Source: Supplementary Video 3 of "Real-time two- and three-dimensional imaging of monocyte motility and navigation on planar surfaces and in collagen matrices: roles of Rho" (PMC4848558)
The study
The authors film primary human blood monocytes on flat surfaces and in loose or dense collagen type I matrices, and use inhibitors of Rho, ROCK and nonmuscle myosin II to test what this signalling does in motility and chemotaxis.

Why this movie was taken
It is the 2D reference sequence for cells that are also shown as a 3D reconstruction. Live monocytes are on a 2D surface, with no collagen matrix and no inhibitor mentioned. Green is Alexa Fluor 488-conjugated anti-CD14 antibody, used to label monocytes. Single panel; each frame is an extended-focus projection of a spinning disk confocal stack (14 planes, 1.45 µm steps, 60x objective). The stated rate is 12 stacks per min over 20 min, but the file holds only about 58 distinct images, so the real interval between them is unsure. No clock is printed. Whether an fMLP (chemoattractant) gradient was present, and its direction, is not stated for this movie. Scale bar 10 µm. The grey side bands are padding.

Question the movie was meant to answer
What shapes do monocytes take on a flat surface, and how do their shape and position change over time?

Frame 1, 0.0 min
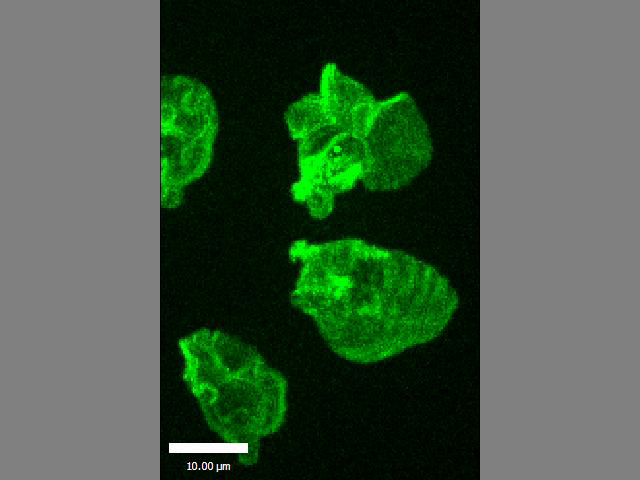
These are primary human monocytes, blood leukocytes that crawl into tissues, here on a flat surface without collagen. Anti-CD14 marks a GPI-anchored receptor on the plasma membrane, so the signal reports membrane rather than actin: where the projection stacks folded or upright membrane it looks bright, and where the cell is a thin sheet seen face-on it looks dim. In crawling leukocytes generally, Rac- and Arp2/3-driven actin polymerisation pushes out lamellae, while Rho, ROCK and myosin II contract the cortex and help release the rear. The study tests that contractile arm; this movie, with no inhibitor mentioned, shows how untreated cells shape themselves and move in 2D.

At least two monocytes extend about 20 µm in outline. The uppermost cell holds out several lamellae at once, a broad dim sheet on one side and smaller lobes with bright, probably upfolded edges, while membrane is heaped in a knobby region opposite the sheet. Its neighbour below looks more polarised, with one smooth, faintly ribbed fan and a narrow end bearing a bright knob, probably front and tail. The fan is not a flat footprint: the 3D reconstruction of the same stacks (Supplementary Video 4) shows a steep, curved sheet rising through much of the roughly 20 µm stack. Leukocytes on glass can build such free-standing lamellae (PMC5614560), so an edge may shift here because a sheet tilts, not only because it grows or retracts. The smaller cells carry curved surface ridges, likely ruffles, and short stubby projections. A single frame cannot show which of these edges are advancing.

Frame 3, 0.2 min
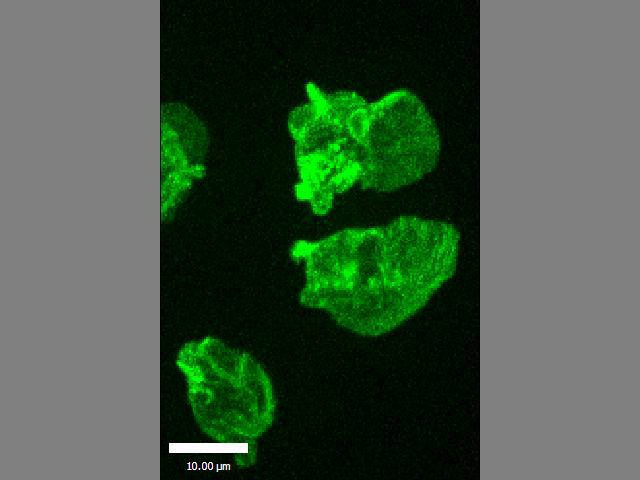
The monocytes are reshaping their lamellae faster than they move their bodies. In the uppermost cell the lobes at the top have collapsed, pulling that margin back about 3 µm and leaving a short bright spike, while the broad sheet has rounded out and advanced about 1 µm. Probably actin assembly is concentrating in one lamella while the others lose support and fold back; the heaped membrane opposite has hardly moved.

The polarised neighbour has swung its fan toward the uppermost cell: one flank advanced about 4 µm and the opposite flank withdrew by a similar amount, while the bright knob stayed put. In the 3D reconstruction the raised sheet leans over as a whole, so the paired shifts probably come at least partly from a swinging sheet and not only from growth at one flank and retraction at the other. The still knob supports the front and tail reading and is probably still adhering. No chemoattractant direction is known, so this may be spontaneous exploration. The lowest cell has withdrawn a side lobe but kept its stubby projection. With the frame interval unsure, speeds cannot be calculated.

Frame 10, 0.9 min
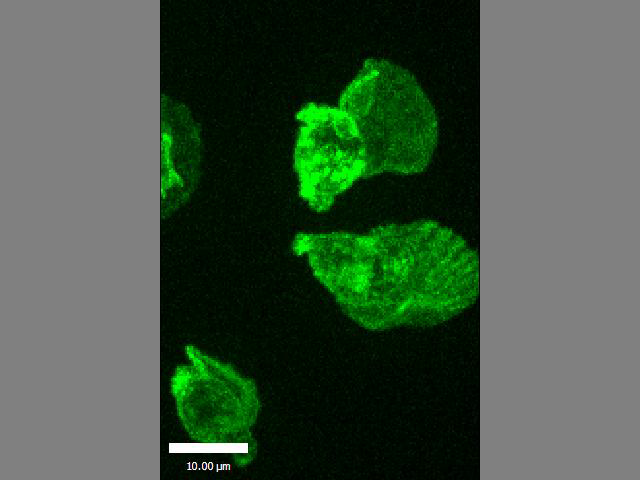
The two larger monocytes are sharpening their front-rear polarity. In the uppermost cell, the side lobes and spike have folded into a compact, CD14-rich body, while the single thin sheet has swung away from its neighbour: one flank advanced about 4 µm and the opposite one withdrew about 2 µm. The body brightens as it shrinks, which fits membrane being gathered into folds, probably by cortical contraction, although CD14 cannot show myosin activity.

The polarised cell has retracted its second rear corner and now tapers to the knob, which still holds its place while the fan has advanced at least 3 µm, out of view. The cell is therefore stretching before its tail lets go. The turn toward the uppermost cell did not last: the withdrawn flank has re-extended, leaving a bright ridge, probably a fold between older and newer lamella. This favours a wandering front over committed steering.

The lowest cell has recast its lobed end as a pointed fold and shifted its body about 2 µm sideways, its stub still in place.

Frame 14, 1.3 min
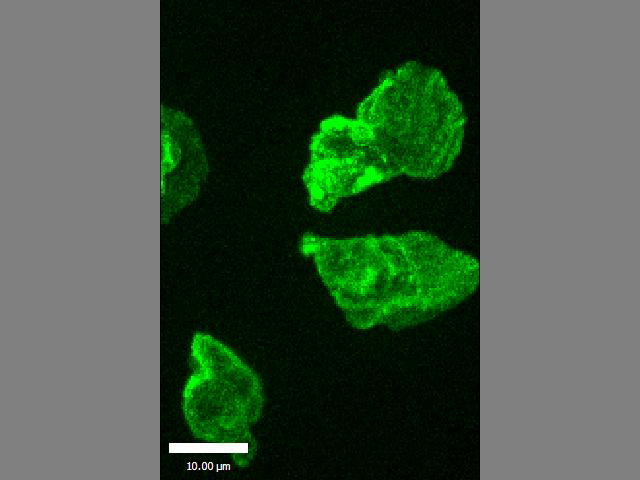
The uppermost monocyte has gone from reshaping to crawling: its sheet has advanced about 3 µm, and the CD14-rich body is now following, its outer margin drawn in by 1-3 µm while the rearmost tip has barely moved. The body has narrowed behind the sheet, as expected if the cortex contracts against a rear that still adheres, probably through the Rho-ROCK-myosin II arm the study tests. The once smooth sheet now carries curved ridges parallel to its front, likely ruffles where membrane lifts and folds back as protrusion outpaces adhesion.

The polarised neighbour's knob has slipped forward about 1 µm, a first hint that its tail is loosening. Its fan has lost its ribs and narrowed to a blunt point, the flank nearer the uppermost cell withdrawing about 2 µm. Its leading edge is out of view, so net advance is uncertain.

The lowest cell has broadened its pointed fold into a lobe extended about 2 µm, and its body has shifted slightly while the stub opposite stays put, suggesting a new front with an anchored rear.

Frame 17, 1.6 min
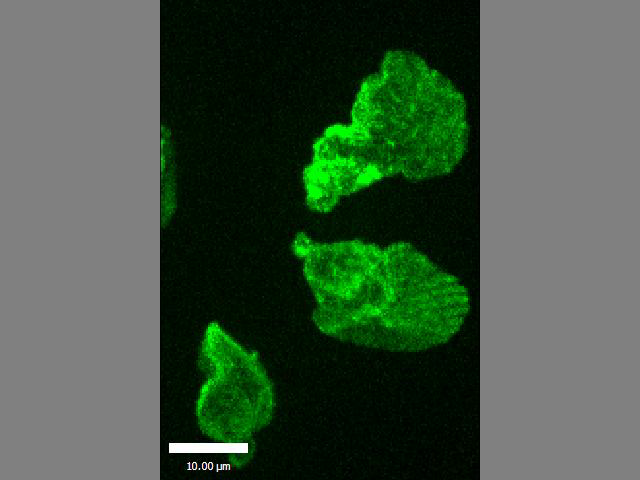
The polarised monocyte has changed course instead of continuing along the blunt point. That point has withdrawn at least 1 µm, bringing the whole leading edge into view. The flank away from the uppermost cell has spread about 3 µm into a broad, ribbed fan, and its lost rear corner has re-extended. Actin assembly may have shifted along the margin, but the 3D reconstruction shows the sheet still raised, so tilting it outward would also widen its outline; either way the front wanders. The knob has moved about 1 µm backward on a narrow neck, so the earlier hint of tail release now looks like back-and-forth movement.

The uppermost monocyte keeps its polarity but widens its sheet, adding a lobe of about 1.5 µm at one flank. The curved ridges have gone, suggesting that ruffles flattened or were absorbed as the sheet spread. Its body narrows about 1 µm while the rear tip holds.

The lowest cell carries its body and pointed lobe about 1.5 µm away from the still-anchored stub. The partly visible cell has withdrawn its margin about 4 µm, by retraction or by moving away.

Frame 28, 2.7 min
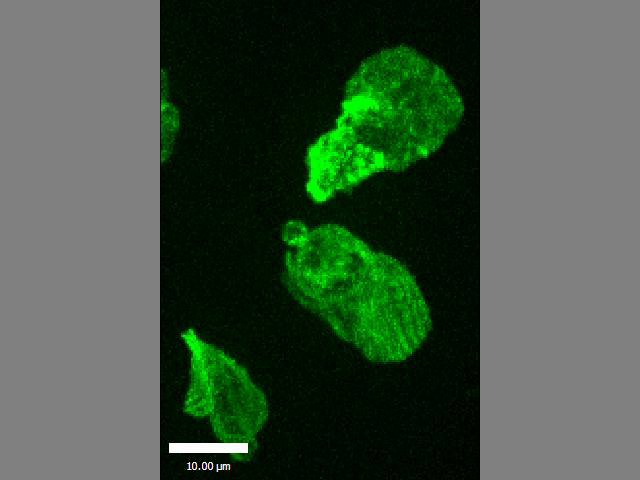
The polarised monocyte is turning its front again: the margin nearest the uppermost cell's side has withdrawn about 5 µm, the adjacent arc has advanced about 1.5 µm, and the ribs have rotated by nearly a right angle with it. Ribs and margin turning together suggest that the raised sheet swings as a unit, as the 3D reconstruction also shows, although actin assembly moving along the margin could contribute. Its rear flank has also spread about 3 µm backward, so this is turning more than crawling. The knob has swollen to a hollow, CD14-rimmed sphere about 3 µm wide and shifted nearly 2 µm backward, so a bleb-like protrusion now fits better than the adhering tail I proposed.

The uppermost cell's front has barely gained ground, but its lobes have merged into one smooth sheet. Its rear tip has moved forward about 1 µm as its body tapers, consistent with contraction and partial rear release.

The lowest cell's lobe has thinned to a spike beside a folded lamella, weakening its reading as a front. The stub persists. The partly visible cell left view; membrane has re-entered about 7 µm away, possibly from another cell.

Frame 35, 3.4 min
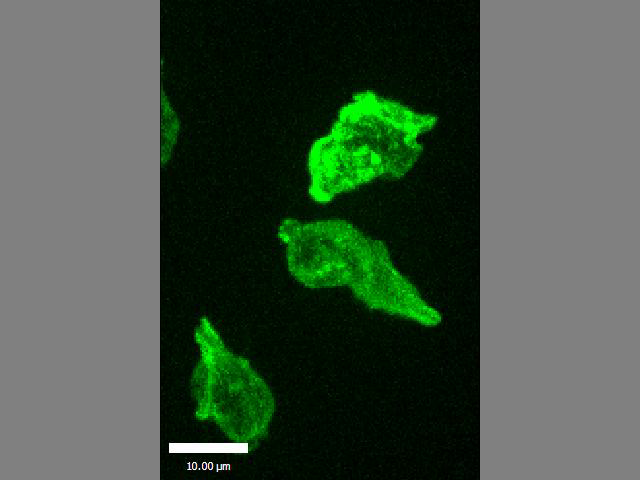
The two larger monocytes lose outline for different reasons: the uppermost retracts its lamella, while the polarised cell mainly turns its sheet on edge. In the uppermost cell the smooth sheet collapsed to a scalloped edge with two corners, then drew in further, leaving one pointed remnant; the front has lost about 6 µm while the rear tip stayed put. The scallops suggest that a few adhesions held as the margin between them was pulled back. CD14-rich membrane piles up along the retracting margin, as expected if the sheet folds into the body. Weakened actin assembly, stronger contraction or both could cause this. The crawl I described earlier therefore stalled.

The polarised neighbour seems to narrow its fan to a slender, ribless point, its flank away from the uppermost cell drawing in by well over 4 µm while the tip gains about 1.5 µm. The 3D reconstruction shows the sheet still broad and standing near upright along that point, so most of this late narrowing is tilt. Its knob has shrunk and become irregular, as a retracting bleb would.

The lowest cell has swung its spike about 2 µm while its stub shrinks in outline; in 3D a narrow ringed foot still stands there, so it may remain anchored. Its body did not collapse, so no uniform response is evident.

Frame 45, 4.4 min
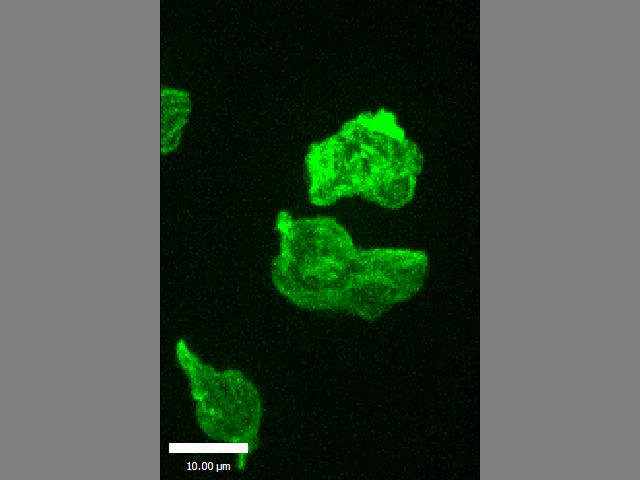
The polarised monocyte swings its upright lamella through the vertical, keeping its front rather than losing and rebuilding it. In projection its slender point first thins to a thread about 1 µm wide while the tip moves 5-6 µm toward the uppermost cell's side; the thread then widens into a ribbon and a ribbed sheet 8-9 µm across. The 3D reconstruction resolves the thread as a broad sheet seen edge-on, standing about 15 µm or more tall, and it shows that face narrowing as the projected ribbon widens. A free-standing lamella can thus sweep space and reorient with little net actin growth. A second lamella spreads 2-3 µm from the body, away from the uppermost cell. The knob has stayed within about 1 µm and remains compact and CD14-rich, which weakens my bleb reading and again favours a persistent, perhaps adherent, tail.

The uppermost monocyte has absorbed its pointed remnant and rounded up. Its CD14-rich margin has drawn in about 2 µm, but a new lobe advances 3-4 µm toward the neighbour, so its stall is giving way to reorientation.

The lowest cell's spike swelled into a paddle, then thinned again as the body shifted 1-2 µm; in 3D this spike too is the edge of a raised flap. A fine process re-extends where the stub stood, above the foot that persists in 3D.

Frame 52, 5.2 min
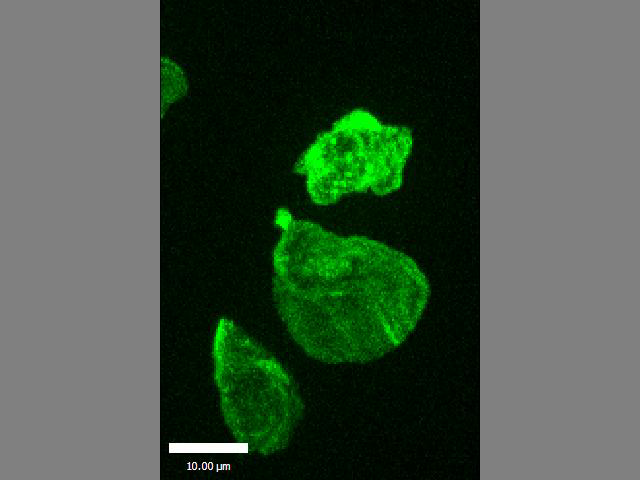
The polarised monocyte has fused its two lamellae into one continuous fan, spreading to about 20 by 18 µm. The margin away from the uppermost cell advanced about 5 µm at first, then only about 1 µm more. The fan grows in the 3D reconstruction as well as in this projection, so this is genuine spreading, and actin assembly has probably extended along the whole arc. CD14 now reads more evenly and dimly across the body, suggesting it flattened as the sheet spread. Ribs and a short radial fold appeared as advance slowed, perhaps where membrane buckled. The knob has held within 1 µm while the rear tapers behind it, again favouring an adherent tail.

The lowest monocyte makes its clearest move yet: it swings its spike about 6 µm toward the polarised cell, broadens it into a wedge and carries its body 3-4 µm, mostly late. The fine opposite process disappears from the outline, but the narrow foot beneath it holds its place in 3D, so the cell probably pivots about that foot rather than leaving it.

The uppermost cell instead remains compact. Its lobe facing the neighbour has withdrawn about 1.5 µm, so the reorientation I suggested has not held, and its CD14-rich cap has shifted about 3 µm sideways.

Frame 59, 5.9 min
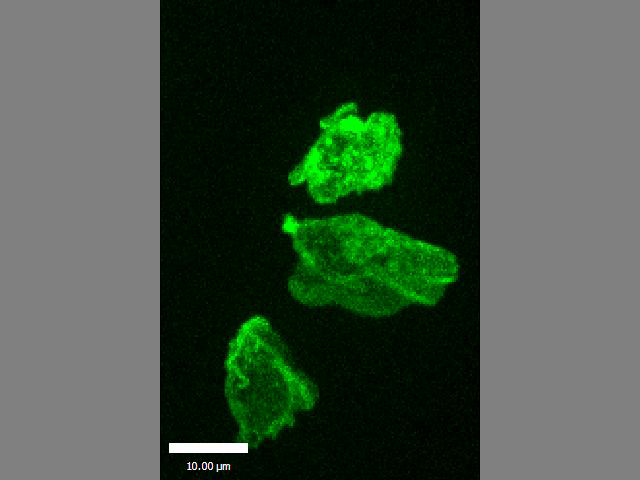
The polarised monocyte has broken up the continuous fan and narrowed protrusion to one flank. The margin farthest from the uppermost cell withdrew about 1 µm at first, then some 5 µm more in a rapid late collapse, while a blunt lobe advanced 3-4 µm opposite the knob. The radial fold lengthened before the collapse and now runs beside that lobe, so it perhaps marked a boundary between supported and failing lamella. Local loss of actin assembly or adhesion, or contraction, could explain the retraction. The knob slipped only about 1 µm forward, still consistent with a dragging tail. The lowest cell came close beforehand, but no contact is visible.

The lowest monocyte has swung its tip another 4 µm sideways and rounded it, shifting its body 1-2 µm the same way. Its opposite end became jagged, probably with small retraction fibres where adhesions let go.

The uppermost cell stays compact, absorbing one corner while raising a curled flap and lengthening a short side projection: its surface remains active without crawling.

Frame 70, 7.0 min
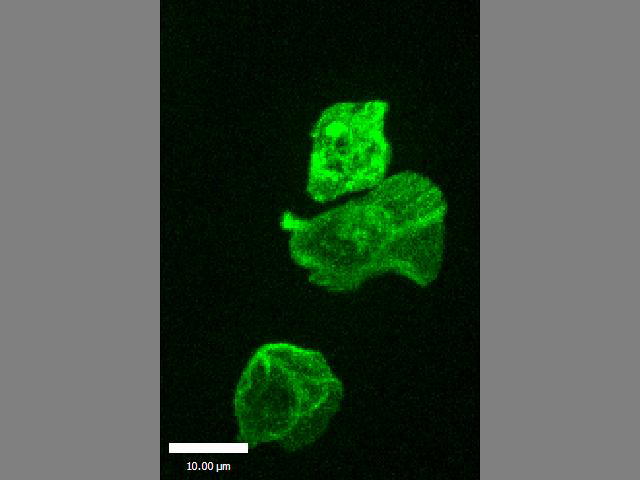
The polarised monocyte swings its front toward the uppermost cell, mainly by twisting a standing sheet. The leftover sheet on its far side collapses first, by about 3 µm, and the blunt lobe narrows to a neck. The lobe then fans out, its near flank advancing about 8 µm in two similar steps, with the ribs and radial fold swinging along. The 3D reconstruction shows a curled, raised band that turns without growing as the projected fan widens, so the same lamella is probably reoriented rather than rebuilt. The concave margin behind the opposite corner suggests an edge under tension between two adhesions. The knob holds within 1 µm, supporting an adherent tail.

The fan now meets the uppermost cell's edge, though a projection cannot distinguish touching from overlap. That cell had already absorbed its flap and side projection and begun narrowing, so contact did not start its contraction.

The lowest cell has withdrawn its tip over 3 µm and spread a smooth lamella about 3 µm sideways, over the jagged margin. That margin was therefore not a committed rear, as I had implied.

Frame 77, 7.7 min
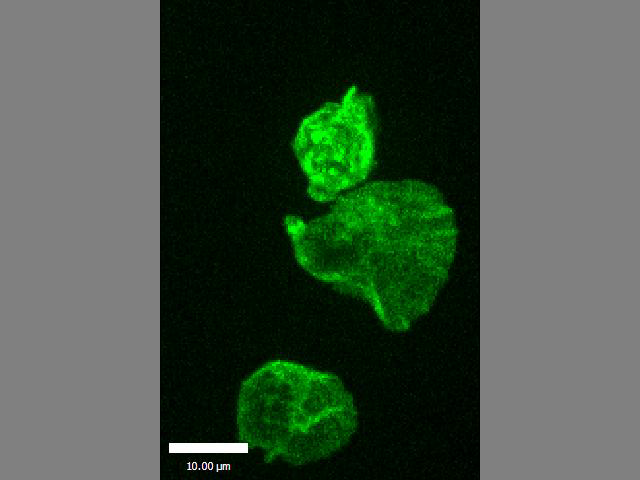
The polarised monocyte now spreads its front in the opposite direction, away from the uppermost cell. Its far corner sweeps about 5 µm, mostly early, while the flank that had reached the uppermost cell draws back about 1 µm, merging everything into one fan nearly 20 µm across. The radial fold fades to short ribs as the fan grows, suggesting that spreading takes up folded membrane. The corner moved so far that it was not the fixed adhesion I proposed. The knob slides about 1 µm forward and the far rear flank draws in, so the tail is starting to follow. Contact may have redirected protrusion, but this front has wandered without it.

The uppermost cell rounds up and shifts about 2 µm sideways, mainly late. It extends a thin spike with a dim flap beside it, and a small lobe facing the neighbour stays put, perhaps still adhering.

The lowest cell carries its body about 2 µm away from the polarised cell behind its smooth lamella, making that sheet a genuine, if brief, front.

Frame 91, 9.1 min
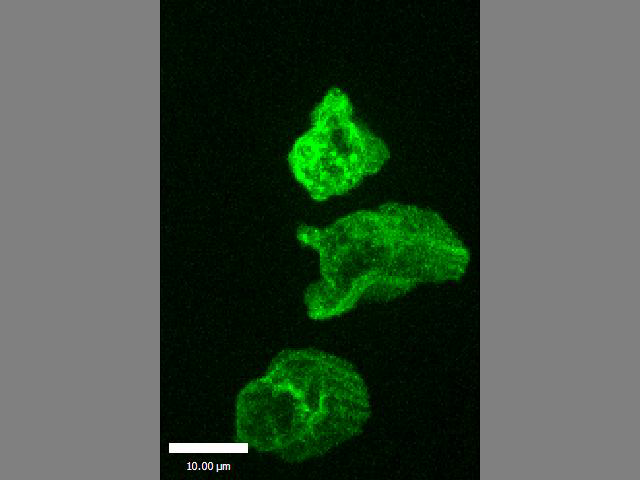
The polarised monocyte divides its single fan into two competing lobes and lets go of the margin between them. Its ribs converge into a forward lobe that gains about 1.5 µm, mostly early. The other corner first broadens, then swings back about 11 µm beside the rear and folds late, leaving a CD14-rich crease that stands up as a ridge in the 3D reconstruction. Actin assembly has probably persisted in the forward lobe while support failed in between. The knob slides about 2 µm forward and swells again into a small CD14-rimmed sphere as the flank behind it hollows, so it behaves both like a dragged tail and like a bleb. A gap opens because this cell's near margin withdraws about 3 µm, not because the uppermost cell moves off.

The uppermost monocyte stays in place but thickens its spike into a knobby projection and pushes a dimmer lobe out about 2 µm, a possible new front.

The lowest monocyte redirects its lamella toward the polarised cell, spreading 1.5-3 µm with fine ribs, while its rounded body holds still behind curved folds. It is stretching rather than crawling, so its previous front was indeed brief.

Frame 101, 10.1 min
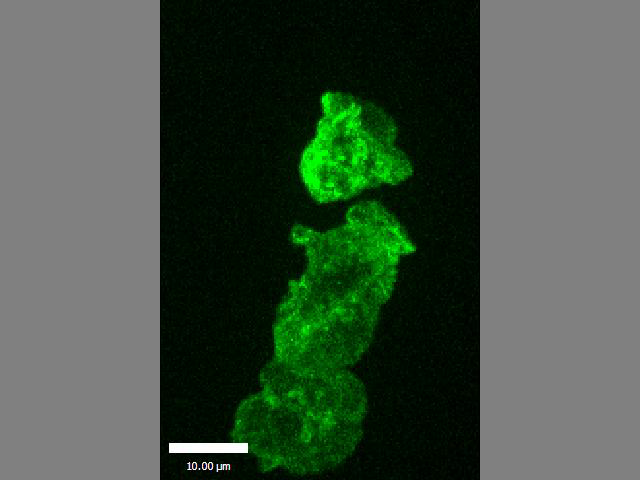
The polarised monocyte has reversed its two competing lobes: the folded corner wins, and the forward lobe I thought was sustained fails. A dim lamella spreads past the CD14-rich crease and gains about 6 µm toward the lowest cell, while the old forward lobe draws back about 7 µm, fastest late, leaving a pointed remnant. Actin assembly has probably moved to the folded corner. The knob holds within 1 µm, so the tail has stopped dragging.

The advance stops roughly where this lamella meets the lowest cell, and the front then shifts sideways by about 2 µm. That fits a physical block, although the projection cannot separate touching from overlap. The lowest cell's margins near the meeting place draw back 1-1.5 µm late, its ribs fade and its curved folds break into patches. Contact may contribute, but earlier fronts failed without it.

The uppermost cell's lobe has become a modest front: it advances about 3 µm, a thin flap opens beside it, and the opposite margin follows by about 1.5 µm.

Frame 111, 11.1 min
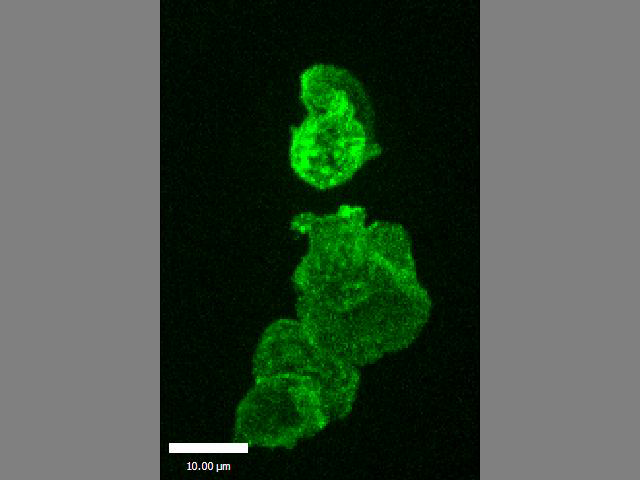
The polarised monocyte turns its front away from the meeting place with the lowest cell. It first absorbs the pointed remnant of its failed lobe into a CD14-rich clump, then bursts sideways late, its free flank spreading about 6 µm while the opposite flank withdraws about 3 µm. A ridge now crosses the new sheet near its former margin, so lamella probably spread past an older fold. The knob shifts about 1.5 µm backward. Contact may have steered this turn, though the front has wandered without it.

The lowest monocyte shows no lasting withdrawal from contact. As the neighbour's flank clears, a dim, rounded lobe lies where that flank was, probably this cell's lamella extending into the space or already overlapping it. Its far margin draws in about 3 µm behind curved folds, so the rear now follows.

The uppermost monocyte crawls again, away from its neighbours: its lobe and flap merge into one curved lamella advancing over 3 µm, the side lobe shrinks to a stub, and the rounded, CD14-rich rear follows by about 2 µm.

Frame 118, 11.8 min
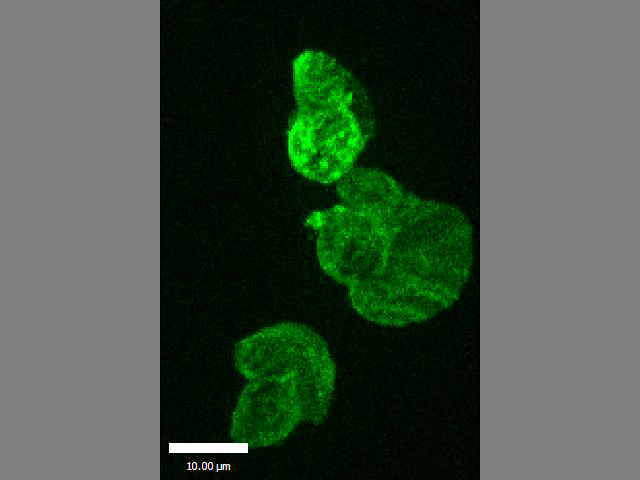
The polarised monocyte completes its turn and begins to carry its body along, using two fronts. Its free flank advances about 5 µm away from its rear, while a second lobe spreads about 7 µm toward the uppermost cell, mostly early, and reaches that cell's rear. The margin facing the lowest cell withdraws about 5 µm, gathering late into curved ribs, probably membrane folding as support is lost. The body rounds up and its rear flank draws in about 3 µm, while the knob compacts and slides about 1.5 µm forward, consistent with contraction pulling an adherent tail.

Both margins withdraw to separate the lowest cell from its neighbour. The dim lobe is now clearly its own lamella: it draws back about 3 µm and joins a smooth crescent that extends 2-3 µm on the opposite side. Contact may have encouraged this turn, but cannot be proved.

The uppermost cell keeps crawling, its tip gaining about 2 µm and its rear following by 1 µm as the stub is absorbed. It was moving before the neighbour's lobe arrived.

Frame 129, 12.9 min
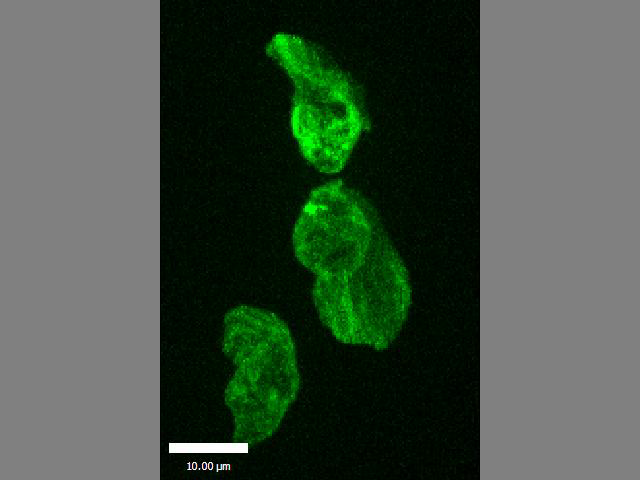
The polarised monocyte abandons its second front and swings its sheet toward the lowest cell. Its free flank draws in about 8 µm, slowly at first and then fast, while the end near the lowest cell advances about 3 µm, mostly late. In the 3D reconstruction the fan stays as broad as before during the slow part and shrinks only later, so the sheet first tilts toward upright and then probably loses area. The curved ribs gather into one long fold, as expected if membrane collects along the tilting sheet. The lobe near the uppermost cell shrinks to a point, perhaps a last adhesion, and a gap opens. The rounded body shifts about 3 µm back toward the old rear, enclosing the knob in its outline, so the forward carriage I described did not last.

The uppermost monocyte crawls on more persistently: its tip stretches steadily about 4 µm, its side flap shrinks to a stub, and its tapered, CD14-rich rear follows by just over 1 µm.

The lowest monocyte draws in its crescent by 4-5 µm, folding it into ribs, then pushes out another margin about 2 µm late. A gap to its neighbour persists throughout, so this retraction needs no contact.

